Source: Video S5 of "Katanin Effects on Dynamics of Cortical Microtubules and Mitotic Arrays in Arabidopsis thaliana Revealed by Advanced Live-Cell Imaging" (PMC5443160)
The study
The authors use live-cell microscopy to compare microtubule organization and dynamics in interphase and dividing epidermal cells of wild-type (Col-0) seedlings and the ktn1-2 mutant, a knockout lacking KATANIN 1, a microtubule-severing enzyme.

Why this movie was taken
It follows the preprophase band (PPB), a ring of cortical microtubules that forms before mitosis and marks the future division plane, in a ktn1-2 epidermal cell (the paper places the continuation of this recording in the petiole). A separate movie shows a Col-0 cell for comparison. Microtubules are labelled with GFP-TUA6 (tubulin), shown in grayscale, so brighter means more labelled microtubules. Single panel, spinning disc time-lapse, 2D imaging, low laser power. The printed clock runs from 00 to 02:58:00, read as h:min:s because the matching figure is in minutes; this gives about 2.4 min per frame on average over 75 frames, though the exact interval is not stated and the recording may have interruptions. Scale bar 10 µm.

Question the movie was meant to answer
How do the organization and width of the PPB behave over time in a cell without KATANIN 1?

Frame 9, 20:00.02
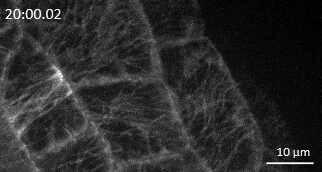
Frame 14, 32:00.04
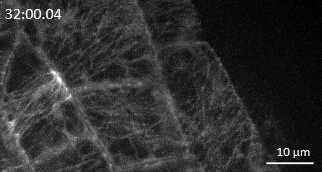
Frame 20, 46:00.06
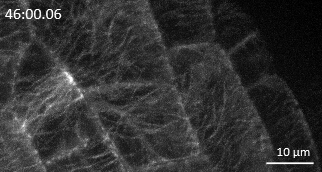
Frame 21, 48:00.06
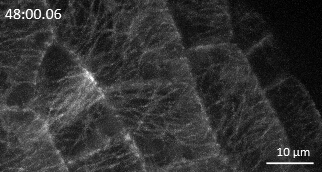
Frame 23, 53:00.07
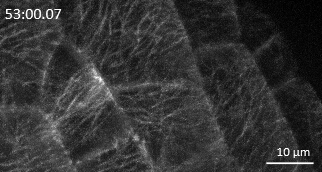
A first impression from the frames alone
The band may alternate between aligned and splayed states with a rough 20 min rhythm. Seen in the frames: loosened or splayed states occur near 32, 53, 72-75, 92 and 111 min, with straighter, more closely packed states between them (about 20, 46-48, 65, 80-84, 96-101 and 116-118 min). The gaps between the splayed states are about 18-21 min. A weaker splay at 123-125 min breaks the spacing, and the swings become smaller once the wedge forms. The notes call these separate fluctuations and do not consider their spacing. Established: dynamic instability acts over seconds to minutes, so a 20 min cycle would belong to the whole network. Inference: polymer could accumulate and bundle, then new growth or branching could overload the array, and the misfits could be cleared slowly without severing. With only five or six events chosen by eye, chance or periodic refocusing could produce the same spacing.

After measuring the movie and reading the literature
Band loosens and tightens, but without clear rhythm
In one plant cell lacking the microtubule-cutting enzyme katanin, the ring of microtubules that marks the future division site loosens and tightens over three hours, but frame-by-frame measurement shows irregular change and no detectable 20-minute beat.

The tests most needed, a second long ktn1-2 band and a z-stack, cannot be run: none of the four other movies opened holds such a band. Everything here concerns one cell.

The preprophase band is a ring of microtubules that forecasts where a plant cell will divide. In this cell, which lacks the severing enzyme KATANIN 1, the first reader saw the band alternate between packed and splayed states about every 20 min.

Changing states are visible: a fan at 70-75 min, packed strands at 80-84 min, a loose band at 111 min. Variation in width and order is two to three times the placement error. But only 3 of the reader's 5 splay events are wider, or less ordered, than both flanking aligned states, and shifted layouts do as well in 9-30% of cases. Pooled, RMS width does separate the states (p 0.018) and wide-zone order weakly (p 0.041); half-maximum width and narrow-zone order do not.

No rhythm was detected. In frames 9-54, power at 17-23 min did not exceed autocorrelated noise in width (p 0.18), order (p 0.43) or their composite (p 0.24). No measure held a run of more than 2-3 peaks at the claimed spacing, where the reader lists 5. The test always finds an injected cycle as large as the residual variation, but one half that size only about half the time.

Some results point the other way. Half-maximum width has a nominal 19-min autocorrelation (p 0.02-0.05, uncorrected). Five peaks so evenly spaced arise in only about 1% of noise series by automatic picking, and four tall peaks that I chose by eye in the paper's width plot lie 20-22 min apart. The whole hand-digitised plot, however, shows no 20-min excess and agrees poorly with my width. A weak cycle therefore stays possible, at about 7%.

Focus is a partial confound: width and order correlate modestly with intensity, drift or sharpness (|r| 0.34-0.37), though neither neighbouring nor global sharpness beats at 20 min.

The source paper already covers the ordinary part: splayed and incomplete bands, partly interchangeable forms in this very cell and a jagged width trace. It claims no rhythm. The maize katanin paper I opened describes frayed bands, not a beat, in the passages returned.

The best reading is irregular change in a loose band, seen as a beat. Its cause, whether turnover, branching or slow clearing without severing, is untested.

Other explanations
1) A weak real rhythm near 20 min, about 7%. For: the even spacing of the reader's list, the nominal acf, the four eye-chosen Fig 7c peaks (about 35, 54, 76, 97 min, 1-5 min later than the reader's first four), and limited power for half-SD cycles. Against: only 3 of 5 events are bracketed extremes, measured runs reach only 2-3, no significant spectral peak in width, order or composite, and the whole hand-digitised Fig 7c trace has no 17-23 min excess (p 0.89-1.0), with a 20-min high-pass filter and an uncertain time base limiting that test.
2) Drift and refocusing as the main cause of the apparent states, about 13%; probably a contributor. For: single plane, large drift; width correlates with band intensity -0.37 and drift step -0.36, order with intensity 0.37 and sharpness 0.34. Against: modest correlations; order does not follow the neighbouring array (r -0.12, frames 9-41 only); neighbour and global sharpness have no 20-min peak (p 0.73-0.99). Not excluded without z-stacks.

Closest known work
Nearest: PMC5443160 (source, opened): same cell; broad, splayed, slowly narrowing, partly interchangeable PPBs and a fluctuating width plot. Left as new: only the claimed rhythm, which is not supported. 
PMC13194689 (passages opened): maize katanin p60 mutants with uneven, frayed and one-sided PPBs, time-lapse of division timing; no band rhythm in the passages returned. 
PMC7296145 (opened by keyword): Arabidopsis ktn1 root divisions; no match for PPB width, oscillation or fluctuation. 
PMC13615675, PMC11112166 (search results only, not opened): katanin loss with abnormal PPBs or organisers. 
Searches for oscillating cortical arrays and PPB time courses showed no PPB rhythm in titles or openings.

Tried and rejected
First tracking jumped to the other attachment after frame 41; redone with a re-seeded template and hand-set attachment positions. The neighbour control box exists only to frame 41. Fig 7c was digitised by hand. Col-0 Video 4 was measured, but order falls to about 0.1 when the mid-span leaves focus, so its smaller width SD (0.24 versus 0.52 um) is not used as a genotype comparison. The evenly-spaced-run test counts automatic maxima and does not model an eye choosing broad events. Its null does not show that noise easily gives the reader's list, so I dropped that argument.

